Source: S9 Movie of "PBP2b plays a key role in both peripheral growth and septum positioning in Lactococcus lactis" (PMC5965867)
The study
The authors examine the role of PBP2b, a transpeptidase associated with cell elongation, in the ovoid bacterium L. lactis, using fluorescent fusions, mutants and β-lactam antibiotics, in normally growing cells and in filaments.

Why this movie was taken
It is part of the filament experiments. Cells of strain NZ3900 expressing Venus-PBP2b (yellow fluorescent protein on the N-terminus of PBP2b, from a nisin-inducible plasmid) were first grown with a low dose of methicillin to make filaments, then moved to a methicillin-free agar pad and filmed by time-lapse. This file is the phase-contrast channel only, a single panel in which cells look dark on a grey background with a bright halo; the Venus fluorescence is in a separate movie (S10) and cannot be seen here. No clock or scale bar is visible in the frames supplied, and the frame interval is not stated for this movie. Many frames of the file are repeats.

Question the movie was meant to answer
What happens to the shape, length and division of a methicillin-induced filament once the antibiotic is removed?

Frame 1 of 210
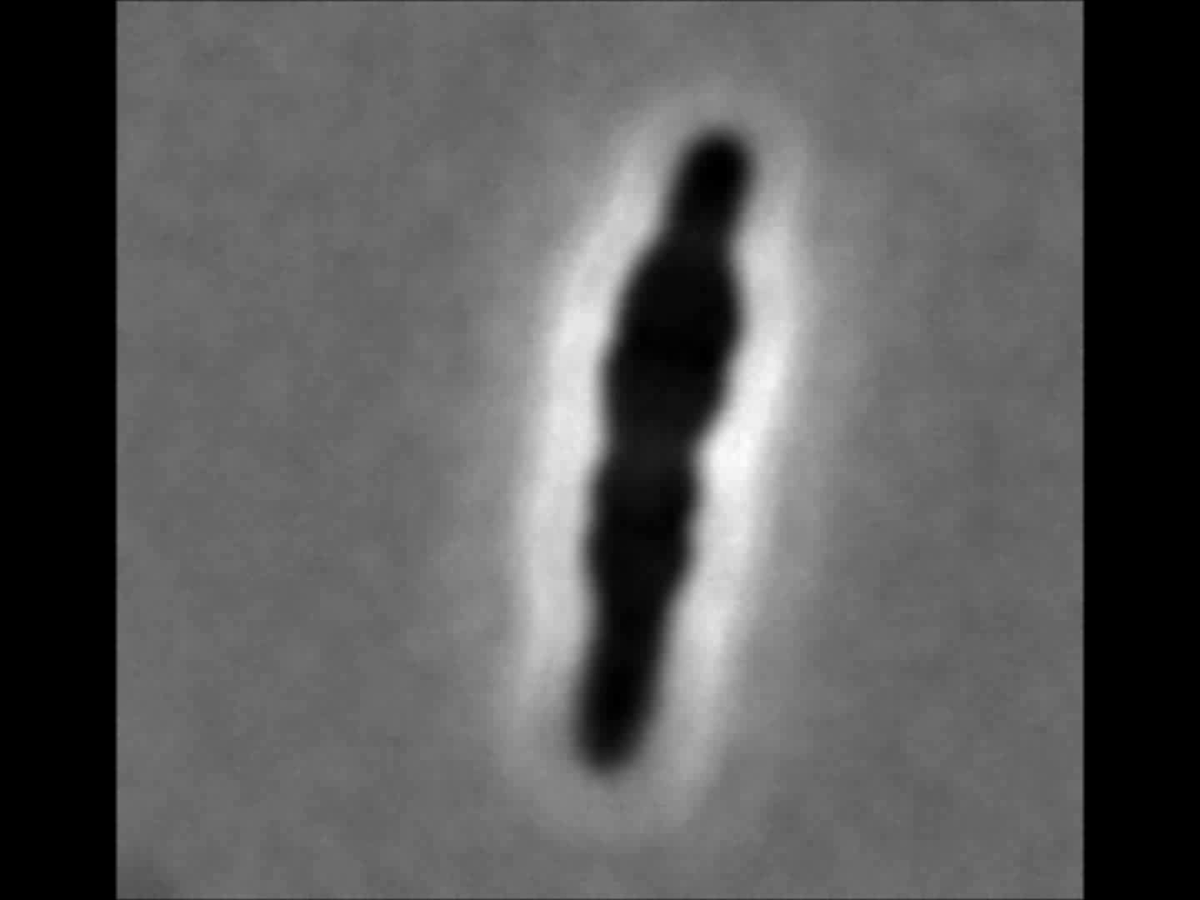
This is a single *Lactococcus lactis* filament, made when low-dose methicillin let the cell lengthen but kept it from dividing. Normally this ovoid bacterium builds wall from a zone at midcell, where an FtsZ ring organises two activities. Peripheral synthesis, associated with PBP2b, pushes the halves apart, and septal synthesis, associated with PBP2x, closes the cross-wall. Methicillin acylates the active-site serine of transpeptidases. At this dose it probably hits the septal enzyme harder, as a suitable dose does to PBP2x in pneumococcus [PMC6386697], leaving elongation to run on. The drug is now gone, but acylated PBPs recover slowly, so renewed division may depend on newly made enzyme.

The cell is roughly six times longer than its widest part, far beyond an ovoid coccus, and its evenly dense cytoplasm suggests it has not lysed. Its width is uneven: two slim ends flank a swollen upper-middle region and a moderately wide lower one, as if wall was made with poor control of diameter under the drug. The slim ends may be older wall from before treatment. The obvious waists lie near midlength and where the wide regions meet the slim ends, but each wide region also carries a very faint dip at its own middle. In the paired fluorescence movie (S10), bright PBP2b bands cross the filament close to those two dips and none crosses the midlength waist. The dips are therefore the likelier active sites, and the midlength waist may be an older site that stalled. Phase contrast cannot show whether a septum already crosses any of them.

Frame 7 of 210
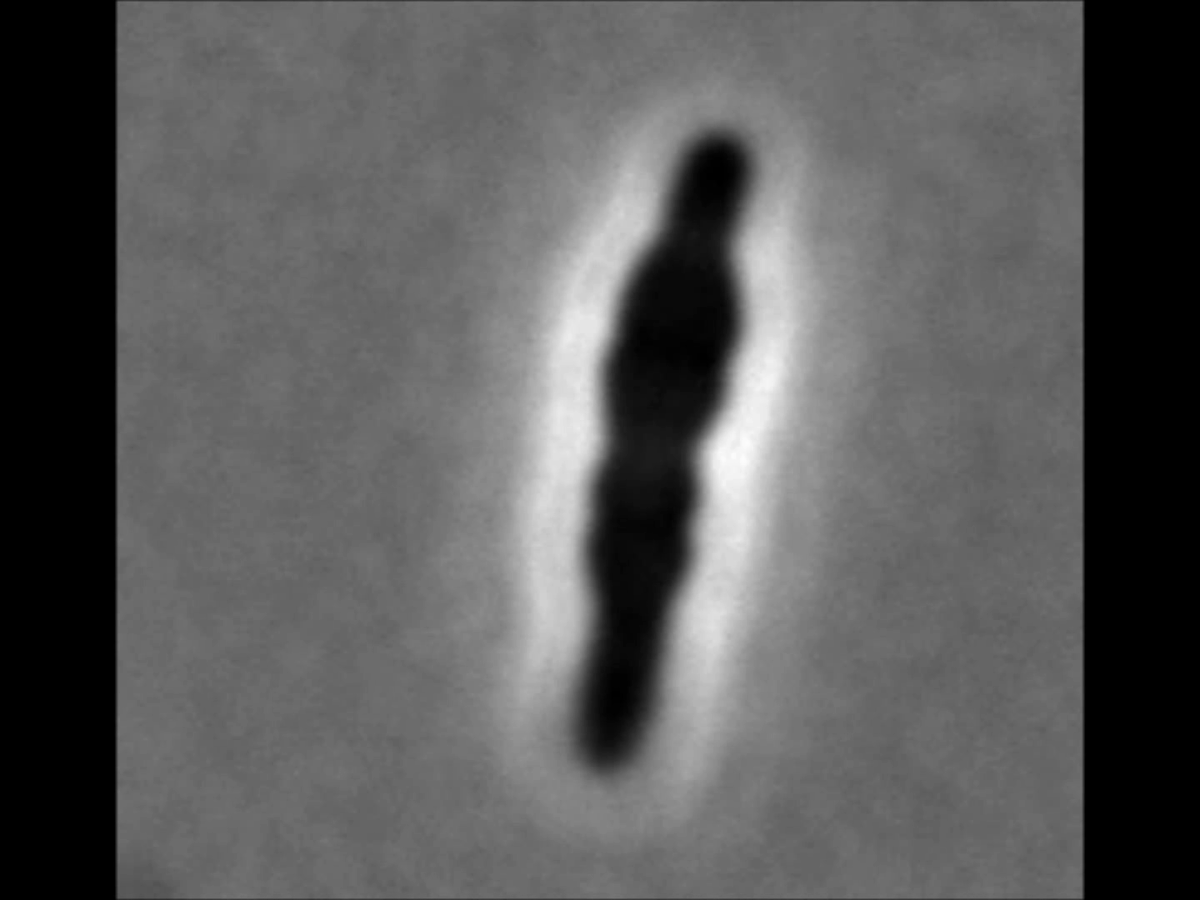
The filament has not visibly grown, constricted or lysed over this interval: its length, its swollen and slim regions and the shallow waists all match the first frame. Because the file repeats many frames, these are probably copies of a single exposure, so the stillness cannot be read as a biological lag after methicillin removal. It neither supports nor weakens the idea that division must wait for new, unacylated transpeptidase. This outline therefore serves as the starting shape, and the useful test will be whether the existing waists deepen first or new constrictions appear elsewhere along the filament.

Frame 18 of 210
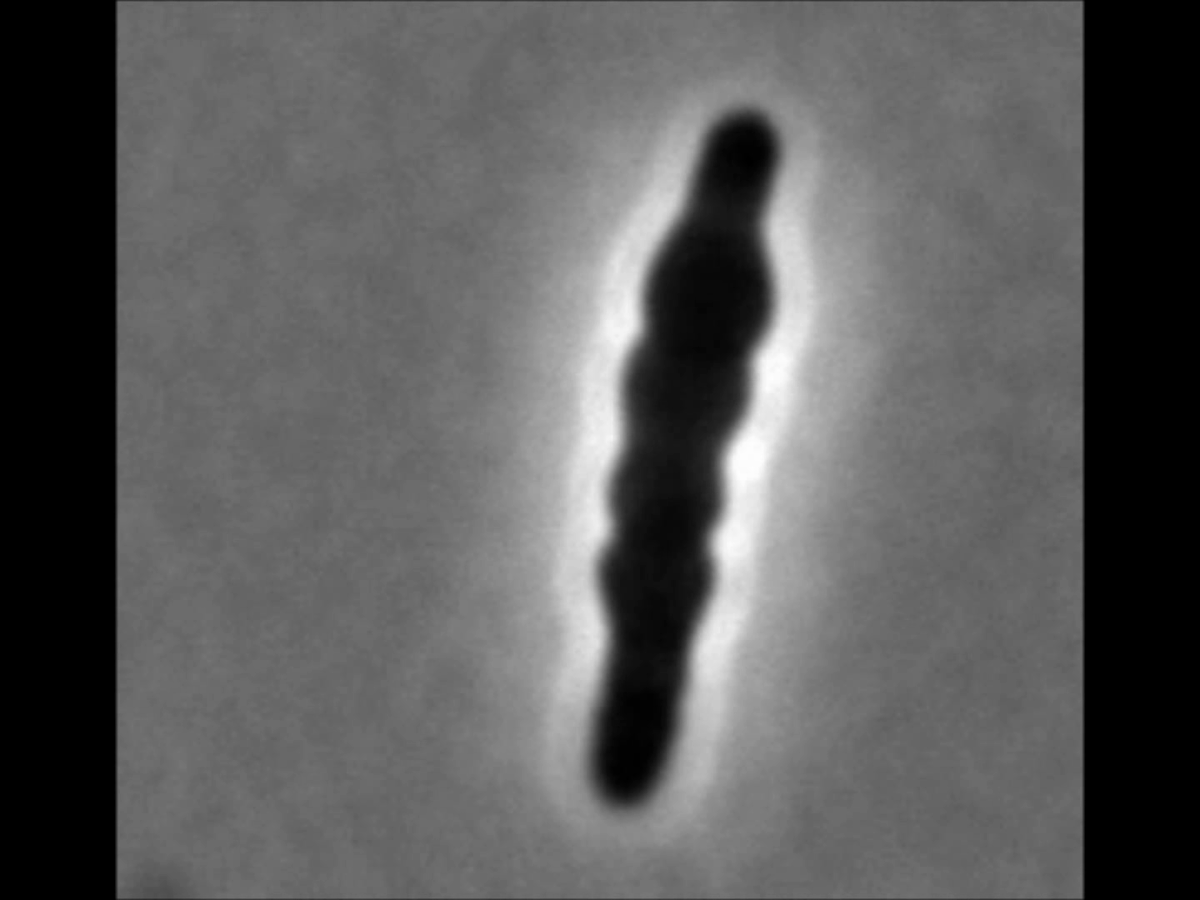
The filament is growing again and is marking out more potential division sites, but it has not divided. It is roughly a tenth longer, and nearly all the gain lies in the wide central part, while the two slim ends keep about the same length. That supports the earlier guess that the ends are older, largely inert wall, with new peptidoglycan inserted between them.

Paired notches now subdivide both the swollen upper region and the wider lower one, giving a row of short, bulging segments roughly as long as ovoid cells. FtsZ rings probably organise wall synthesis at these notches, placed between older sites as in ordinary ovococcal growth. Sharper focus may exaggerate them, since faint hints existed before. The midlength waist has not clearly narrowed, so elongation seems to be outpacing septal closure, perhaps because septal PBPs are still partly acylated. The change arrives in a single step between stored exposures, so its rate cannot be judged.

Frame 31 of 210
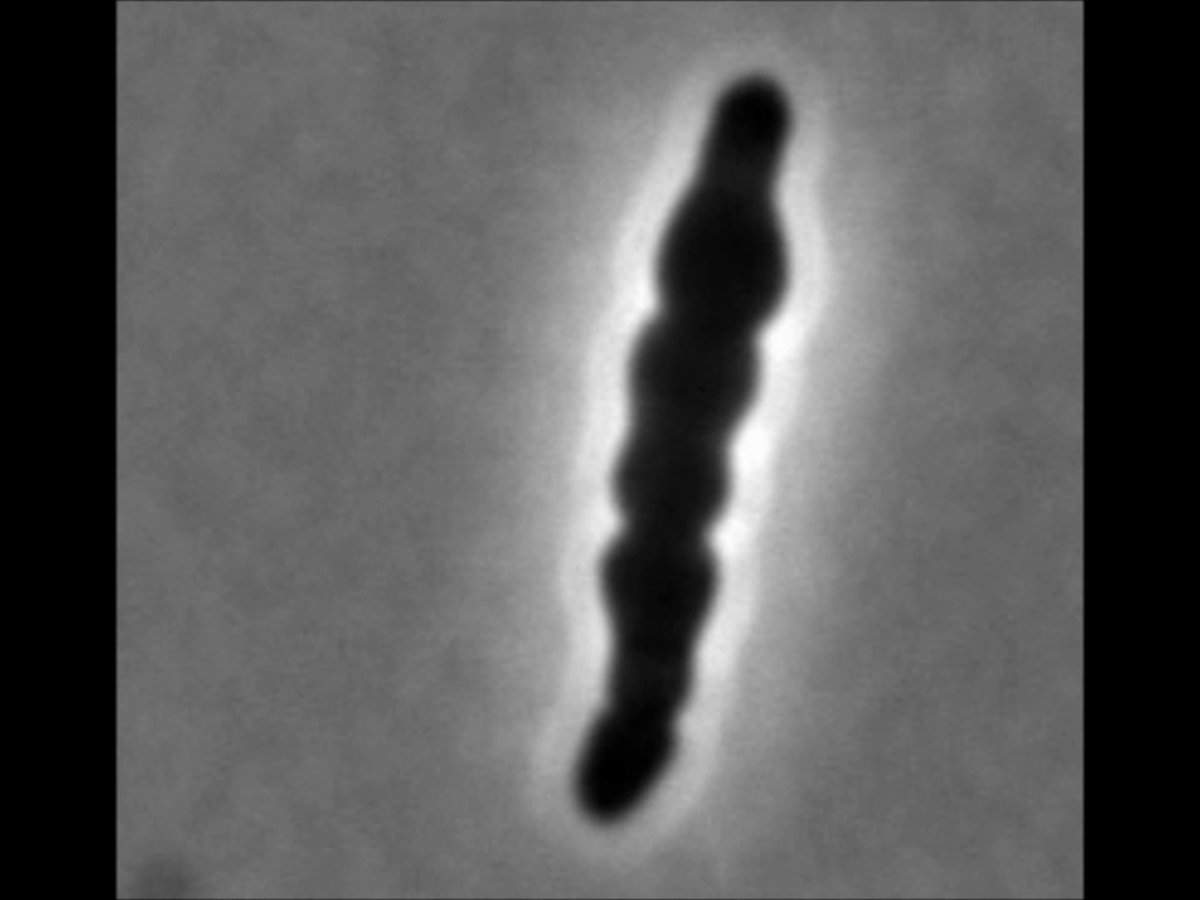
The filament has moved from elongating alone to constricting as well, and its lower end looks like the first unit to begin separating. A notch has formed within that slim end, and the ovoid tip beyond it now tilts off the long axis. A tilt at one point suggests a cross-wall is already in place and hydrolases, perhaps the autolysin AcmA, are splitting it unevenly so the joint hinges. Simple bending at a weak waist is also possible, and the tip is still attached. This corrects the earlier view of both slim ends as inert: the lower one contains an active division site.

Elsewhere, the notches below the swollen upper segment and between the two lower bulges have deepened, while the midlength waist has changed little. Sites therefore progress unevenly, probably reflecting different ages or local recovery of septal PBPs. The filament also lengthened by nearly a tenth, so peripheral synthesis probably continues alongside septation.

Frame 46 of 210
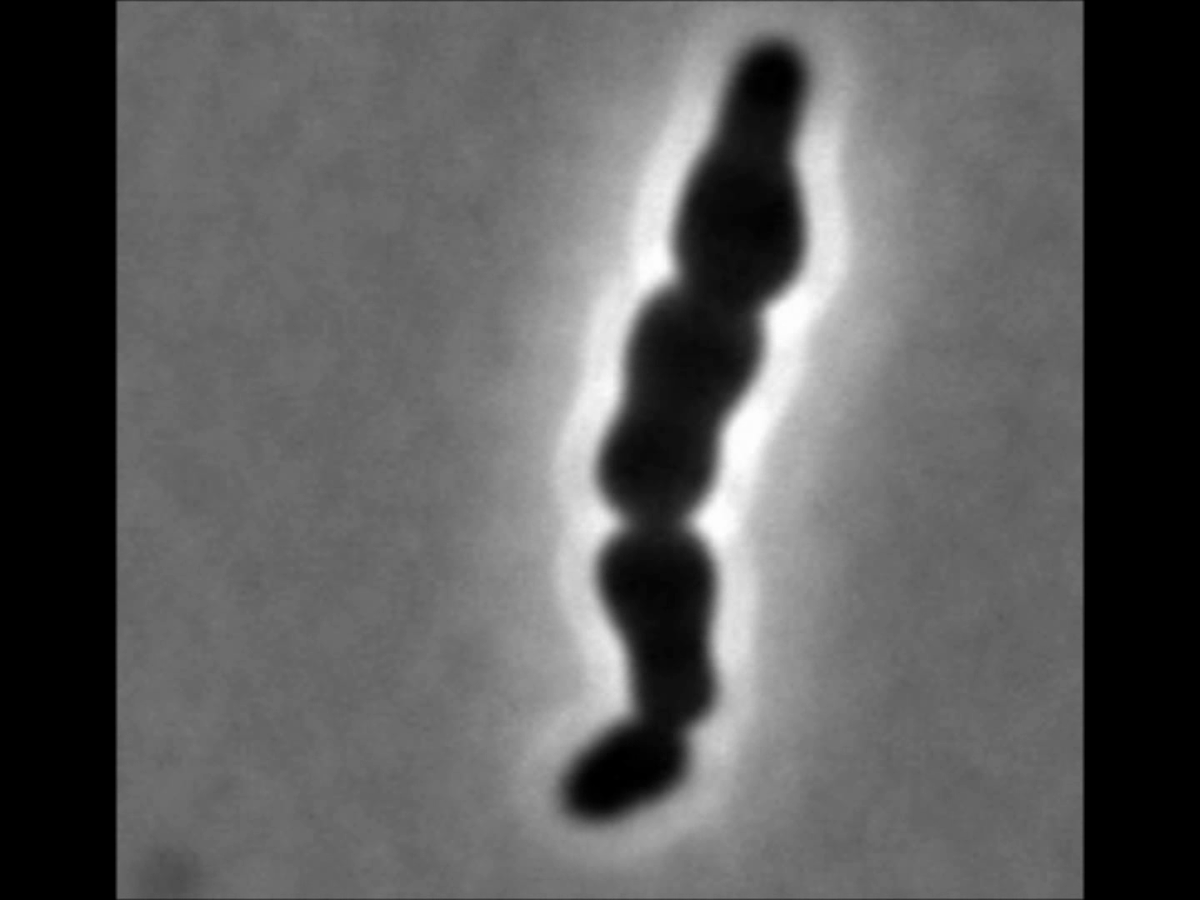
The filament is now splitting into cell-like units, led by its lower half, so septal synthesis must be working again. The constriction between the two lower bulges has deepened and the wall on each side is rounding into new poles, though a dark bridge still joins them. PBP2x and its partners are probably building cross-wall there as hydrolases split its outer edge.

The ovoid tip has swung much further off axis, exposing a squared shoulder on its neighbour while one side stays in contact. This strengthens the case for a completed cross-wall being peeled apart unevenly, with growth against the agar perhaps adding the force.

The notch below the swollen segment is also deeper and slightly kinked, whereas the midlength waist remains shallow. The filament above the hinge is still nearly a tenth longer, most clearly between the two deepening constrictions, so elongation continues alongside division. The slim upper end shows no new notch, and the swollen segment keeps its excess width: division is recovering before shape is corrected.

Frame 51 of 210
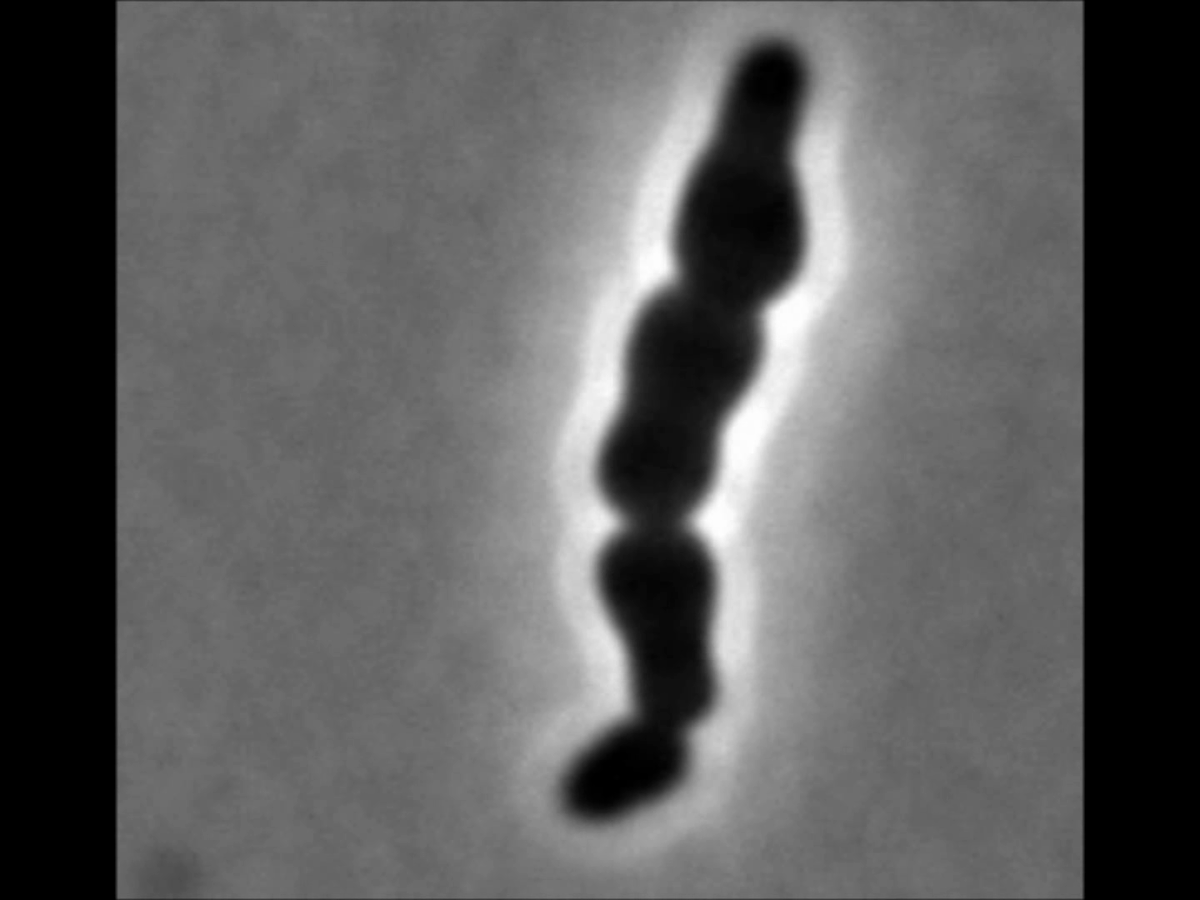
The filament shows no further growth, constriction or separation over this interval: the bridge between the two lower bulges is as wide as before, the ovoid tip holds the same angle against its squared neighbour, and the midlength waist is still shallow. These are probably repeats of one stored exposure, so the stillness does not mean that septal synthesis or wall splitting has paused, and it gives no rate for either.

The state reached so far still stands. Division has resumed unevenly along one filament, furthest at the hinged tip and the lower constriction, while the swollen segment keeps the extra width laid down under methicillin. Whether the lower bridge already holds a finished cross-wall remains open; if it does, the next real change there should be hinging or parting of the two rounded poles, whereas an unfinished septum should first narrow further.

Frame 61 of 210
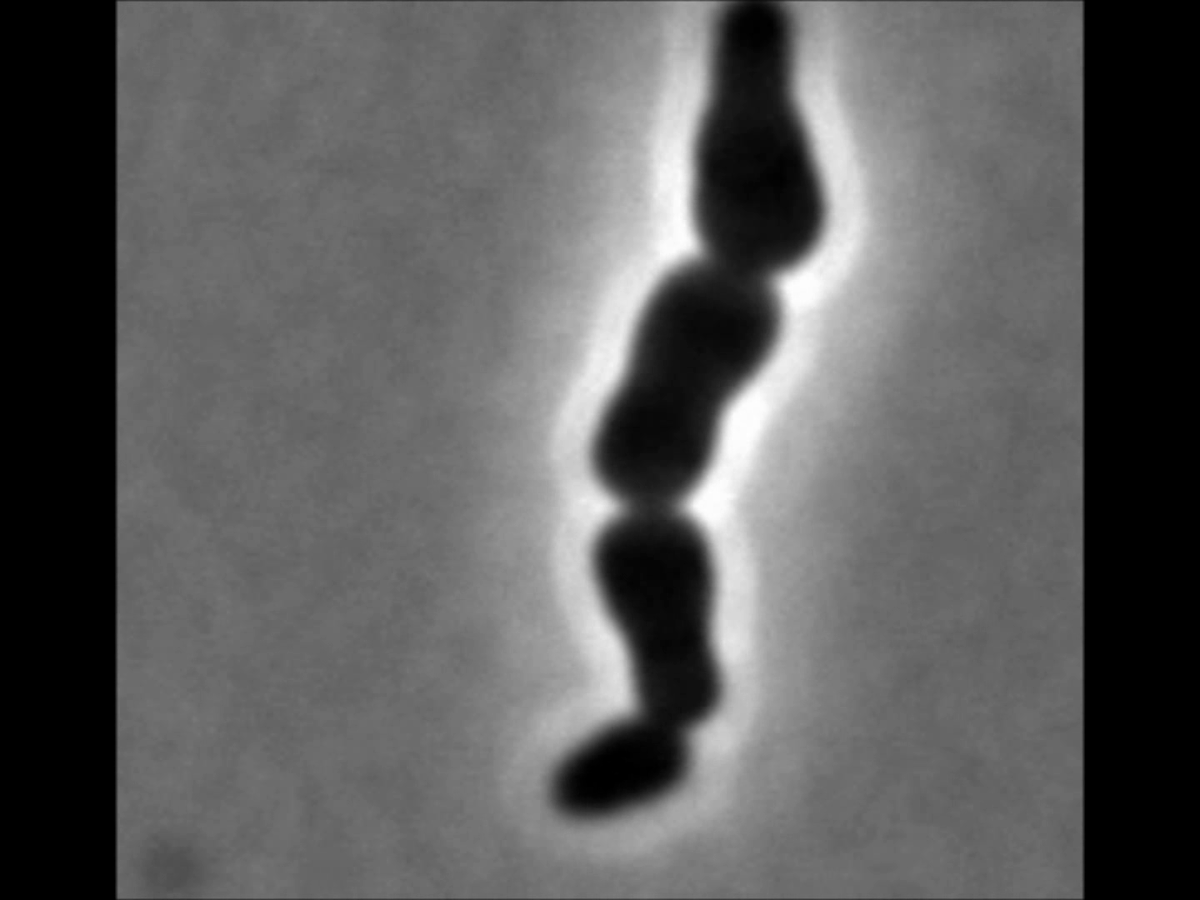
The filament now behaves as a chain of four linked units, as division advances at both main junctions. The neck below the swollen segment has narrowed by roughly a quarter to a third, a paler band crosses it, and the swollen segment has swung so that the chain kinks there. Narrowing with hinging suggests septal enzymes are closing a cross-wall while hydrolases split its outer edge unevenly, although growth pushing against the agar could also bend a thin neck. The lower bridge has thinned by about a quarter as well and is paler, so it too is still constricting, although whether a cross-wall fills it remains unresolved. The ovoid tip is still attached.

Elongation continues: the two units between the upper neck and the tip are each nearly a tenth longer. Peripheral synthesis therefore probably remains active during septation. Meanwhile the midlength waist still lags, and the swollen segment is as wide as before, though its end at the neck is rounding into a pole. Methicillin-era wall is apparently being partitioned into new cells rather than slimmed. The upper tip reaches the image edge, so its growth cannot be judged.

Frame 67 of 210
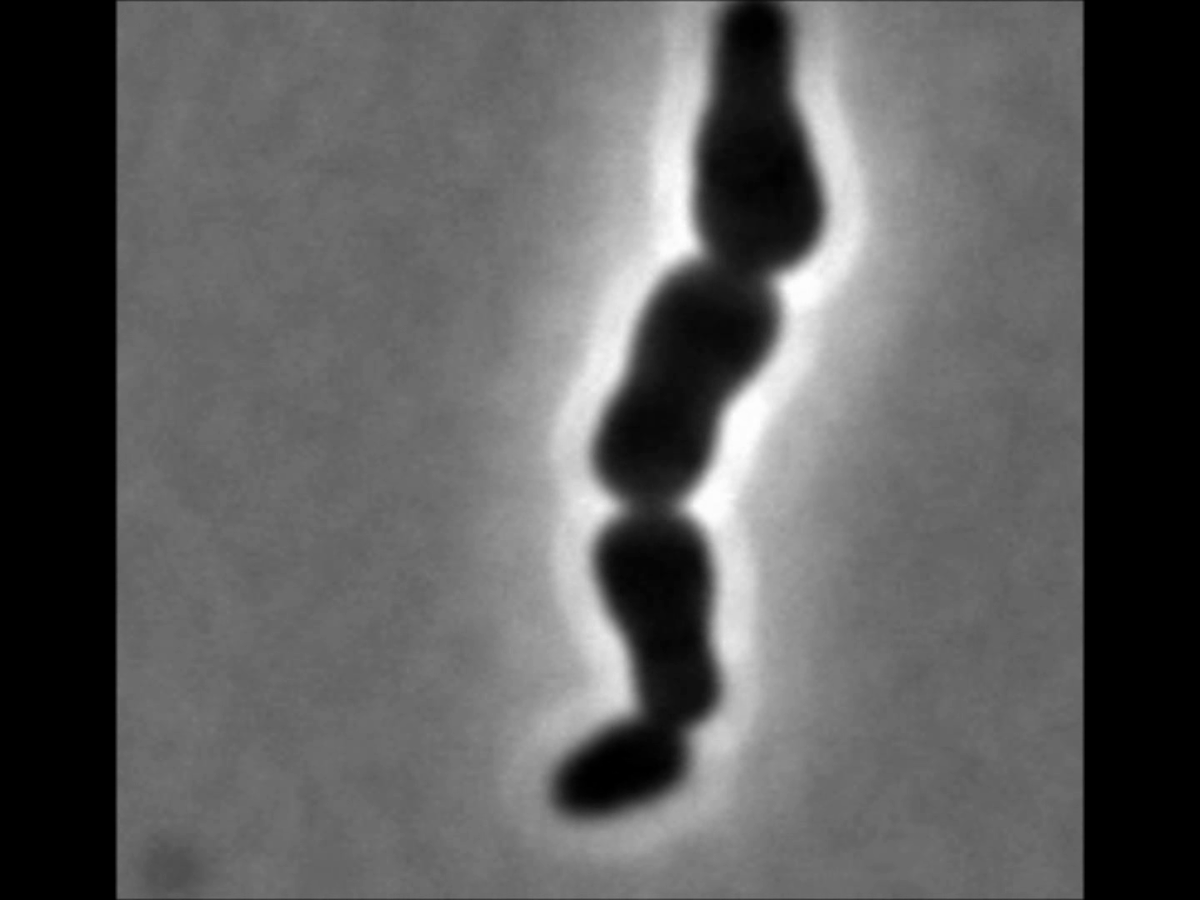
The four-unit chain does not visibly grow, constrict or separate over this interval. Both necks keep their width, the kink below the swollen segment and the angle of the ovoid tip are unchanged, and the midlength waist is no deeper. These are probably repeats of one stored exposure, so they say nothing about whether wall synthesis or splitting has paused.

The lower bridge, still joining two rounded poles, is paler than the cell bodies on either side. That fits a thin neck with little cytoplasm, perhaps largely occupied by cross-wall, but halo light spilling into so narrow a gap would look similar, so septum closure there remains unproven. The unit between the two necks still carries the shallow midlength waist. That could be its next division site, but in the paired fluorescence movie (S10) PBP2b is now concentrated in the lobes on either side and is weakest at the waist, so the site may have been passed over. Deepening of that waist in a later exposure would show that the delayed site can also complete recovery.

